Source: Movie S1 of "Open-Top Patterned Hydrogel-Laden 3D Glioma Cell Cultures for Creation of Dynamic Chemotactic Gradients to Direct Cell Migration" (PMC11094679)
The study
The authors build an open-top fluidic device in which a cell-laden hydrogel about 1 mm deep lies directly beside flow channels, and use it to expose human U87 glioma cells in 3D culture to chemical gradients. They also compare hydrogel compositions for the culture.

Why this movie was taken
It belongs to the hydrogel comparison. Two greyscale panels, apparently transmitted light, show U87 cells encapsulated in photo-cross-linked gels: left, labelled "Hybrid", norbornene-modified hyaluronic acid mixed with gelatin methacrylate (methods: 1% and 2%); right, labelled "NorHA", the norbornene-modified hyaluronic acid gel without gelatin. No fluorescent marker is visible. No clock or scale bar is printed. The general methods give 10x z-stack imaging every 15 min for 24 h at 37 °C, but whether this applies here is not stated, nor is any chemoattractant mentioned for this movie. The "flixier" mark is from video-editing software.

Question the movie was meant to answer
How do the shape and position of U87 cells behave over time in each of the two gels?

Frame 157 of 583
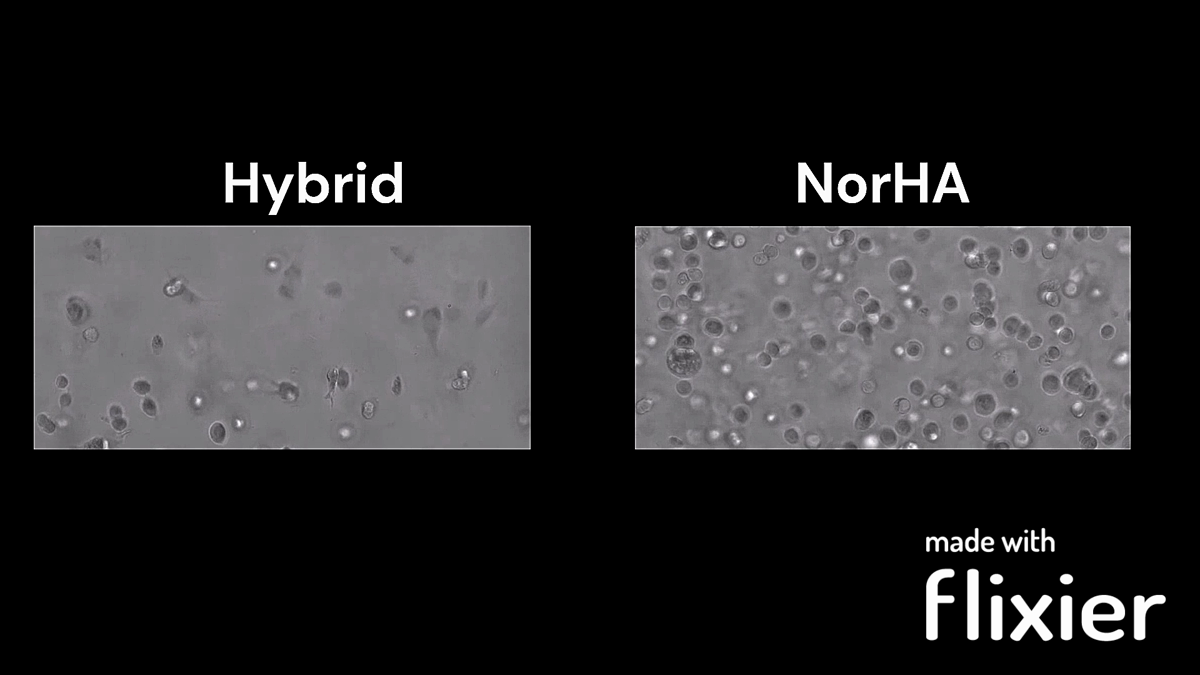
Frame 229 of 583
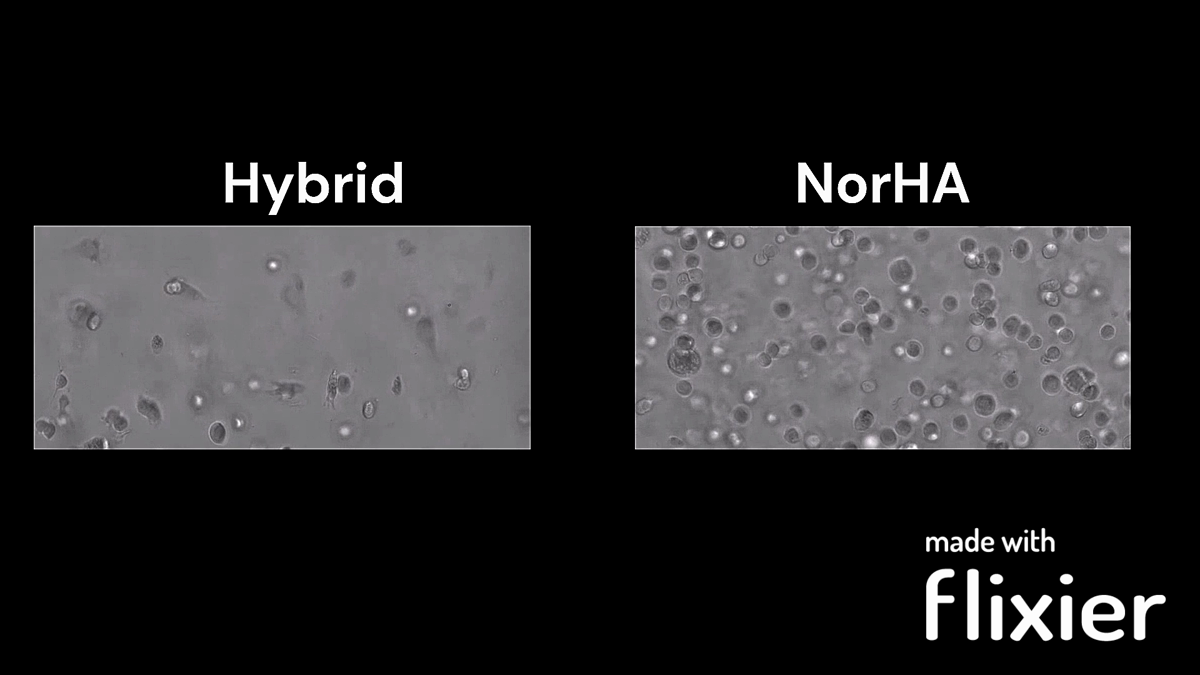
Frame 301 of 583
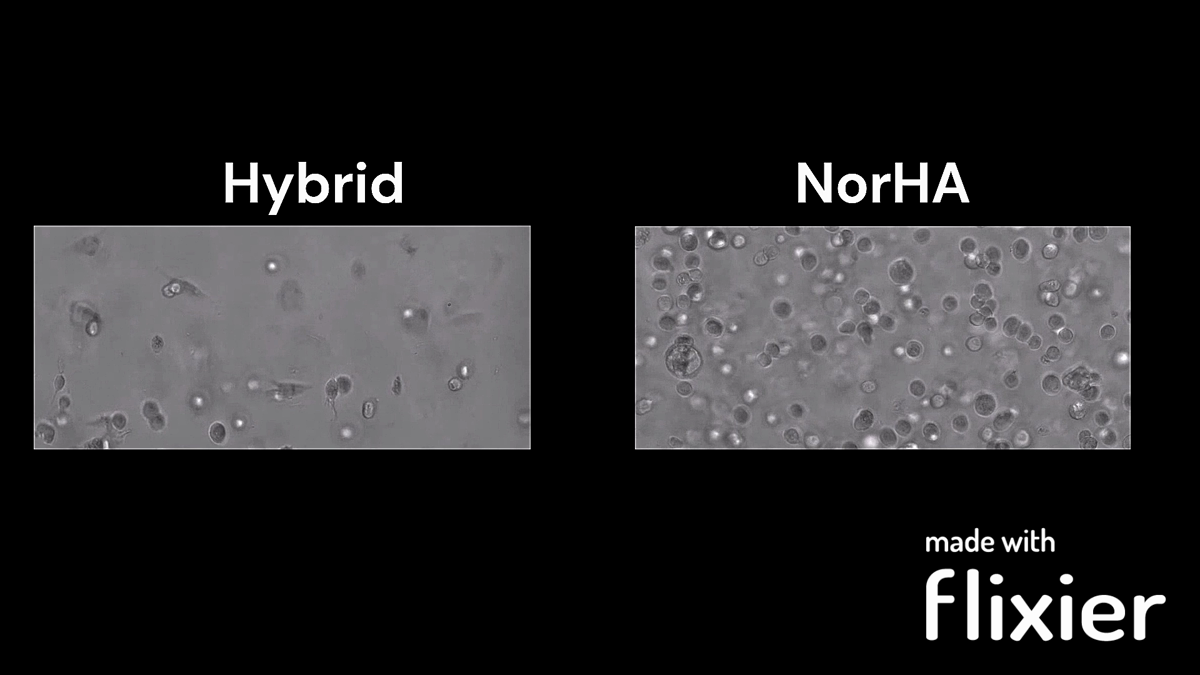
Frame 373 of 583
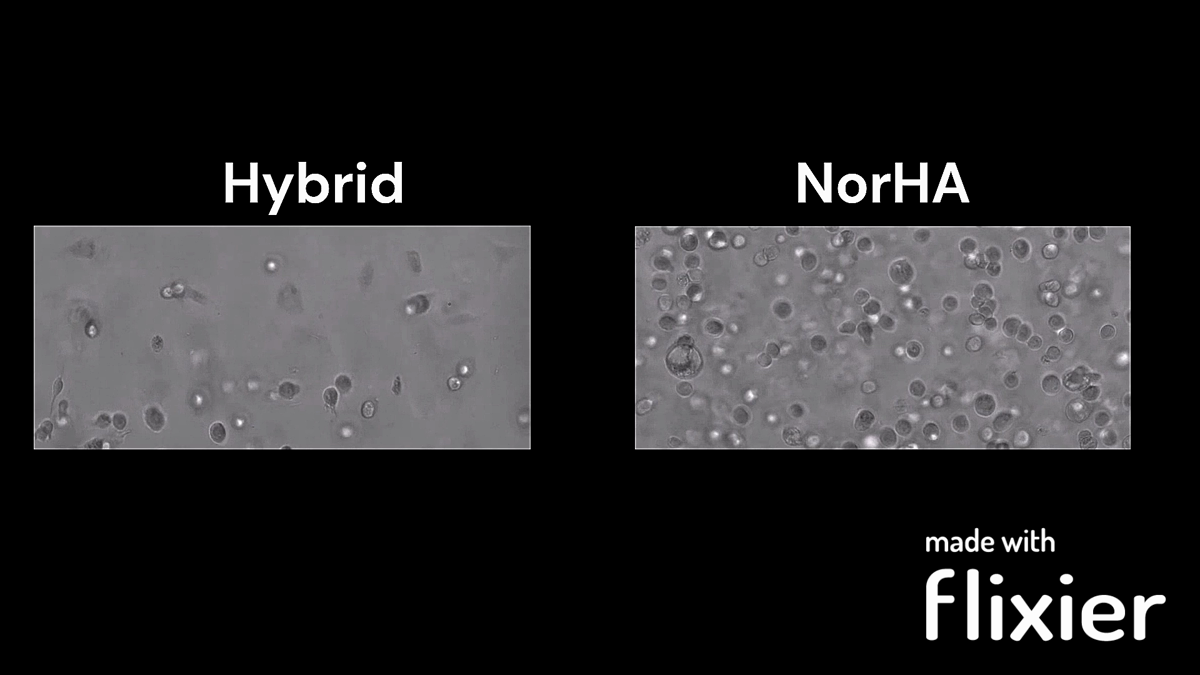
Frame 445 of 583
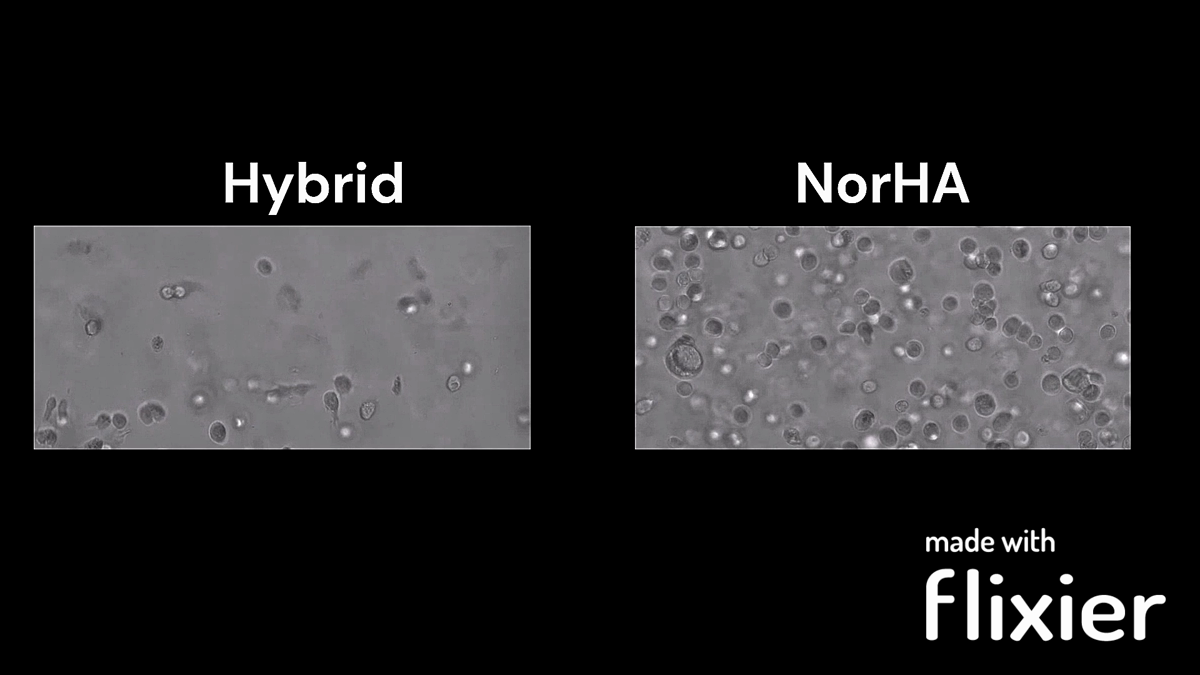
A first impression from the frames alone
One NorHA cell balloons and collapses twice at the same spot. Seen: this small cell turns granular (about 132), gains a clear vesicle (149) and swells into a thin clear ring (165-198). By 214-229 only faint remnants are left. At the same spot a ring with a crescent reappears (379-395), becomes a wide clear ring (412), and collapses to a small granular body (428-445) that persists to the end. Established: a membrane that has truly ruptured should not re-inflate. Inference: the first collapse may not have been lysis. A sealed compartment, either a vacuole, giant bleb or resealed ghost, may fill osmotically, vent and refill inside a pocket of non-degradable gel. This would be a burst-and-reseal cycle in a confined cell. A second cell or vesicle rising into focus at the same place is the main alternative.

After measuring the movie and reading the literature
A trapped glioma cell balloons, fades, balloons again
In a gel that cells cannot grip, one small brain-tumour cell fills with clear fluid and swells to a thin bubble, fades almost from view for about 27 images (about seven hours if the stated imaging interval applies), then shows up again as a bubble of the same size in the same place and shrinks to a cell-sized grainy body.

The decisive tests, a z-stack and membrane or viability dyes, cannot be run on this file, so what follows separates sight from cause.

Seen: one object, two ballooned phases, one measured shrinkage. The file carries 97 distinct images, one every six frames, consistent with 15-minute imaging for 24 h. In the NorHA panel a small dark cell near x 902, y 405 fills with several clear vacuoles, then one dominant one, and becomes a thin ring with a crescent on its left. Its diameter grows from about 13 to 19 pixels and its darkness falls from -16% to about -2% of background. The outline then fades without shrinking. From f217 to f367 only a faint crescent and granule remain. From f373 an outline returns, already 14-17 pixels wide by eye, becomes a ring of the same size and place, and at f421-433 shrinks to a 13-pixel granular body that keeps rearranging. Drift, field focus and neighbours are stable.

Inferred: coalescing vacuoles and ballooning are known in dying glioma cells, where rupture ends the process. Membranes can vent and reseal: nystatin-treated cells balloon, leak and persist as smaller vesicles, and lipid vesicles do so repeatedly. A closed compartment of the same injured cell, perhaps dead, that emptied and refilled is my best reading, at 45%. Of 15 other NorHA spots viewed, one near (684,278) swells, breaks up and re-rounds at least three times by eye, and a large body near (682,357) loses and regains a vacuole. None of six Hybrid spots did so, but they were sampled at every second image and that gel holds few cells.

Against it: the return is largely a return of contrast, which fits a small z movement or index matching. A second cell could have entered from above or below. Darkness recovers only half way. The remnant correlates no better with one ring than the other, and correlation drops mostly 60 frames apart suggest video keyframes. The biggest step in the target and in the (684,278) cell share image f421, and automatic measures do not resolve cycles in that second cell.

The paper uses this movie only for migration and reports NorHA viability near 90%; I found no mention of ballooning. The closest paper opened is the nystatin study; what remains new is a second ballooned phase hours later without an added agent, in one cell. I call it a new case of a known kind.

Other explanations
1. Blister or ghost drifts out of the focal plane and back, or loses and regains refractive-index contrast, with no refilling (about 25%). For: contrast is lost at constant diameter and returns at nearly full diameter; z-stacks were taken but one plane is shown. Against: neighbours keep focus; the first growth and the last shrinkage are real size changes. The fade alone may still be this.
2. A second cell or vesicle enters or rises into the emptied pocket (about 20%). For: the late granular body is cell-sized with internal motion and partly restored darkness, which a leaked ghost should not have. Against: no out-of-focus cell is seen approaching at f337-373, and the outline returns at the remnant's position. Entry along z cannot be excluded.
3. A live cell whose giant vacuole or bleb fills and empties without plasma-membrane rupture (about 8%). For: the vacuole loss and return at (682,357). Against: near-total loss of outline and darkness.
4. Pure video artefact (about 2%): keyframes may shift the timing of faint steps and of f421, but cannot make two 19 px rings.

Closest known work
Nearest: PMC5082891 (opened, passages). Nystatin-treated CHO cells form round cell-vesicles; in slow ruptures contents leak, the membrane reseals and a smaller vesicle remains. Same: a ballooned cell vents and persists as a smaller closed body. Differs: added pore-former, seconds not hours, one rupture described in the passages read, no gel. What is left as new: a second ballooned phase at the same spot after hours of near-invisibility, with no added agent, in 1 cell.
PMC4197780 (opened, passages): lipid vesicles in hypotonic medium show repeated swell-burst-reseal cycles. Differs: no cell, imposed osmotic jump, seconds to minutes.
PMC3118192 (opened, passages): methuosis in glioblastoma cells; macropinosomes fuse to large vacuoles and the cell ruptures. Differs: drug-induced, U251 on dishes, one-way ending.
PMC8261248 (opened, passages): review; vacuole swelling to rupture and death.
PMC6551822 (opened): necroptotic cells can be rescued by blocking MLKL translocation; no ballooning cycles described.
PMC9944300 (abstract only): giant-vacuole dynamics as inverse blebs in endothelium.

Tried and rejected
Stage drift and whole-field defocus: rejected by registration and stable neighbours. First event as a diameter collapse: rejected, the ring fades at full size. Fitted radius in the faint phase: not used, scores are at noise. Radius fit and step change as cycle detectors at (684,278): failed, so those cycles rest on image-by-image viewing. Correlation as proof of continuity: the unmasked value was inflated by a bright neighbour; the masked value has keyframe-like drops and does not tell first from second ring. Ballooning at (1072,405): swells and fades but does not return. (790,434): turns granular and swells about f343-391, shrinks by about f421, no second ballooning. (868,386), (978,342), (936,401): dark-to-pale change without cycles. Hybrid: 0 of 6 spots, far fewer cells, so the gel comparison is weak. A direct keyframe test was not run.

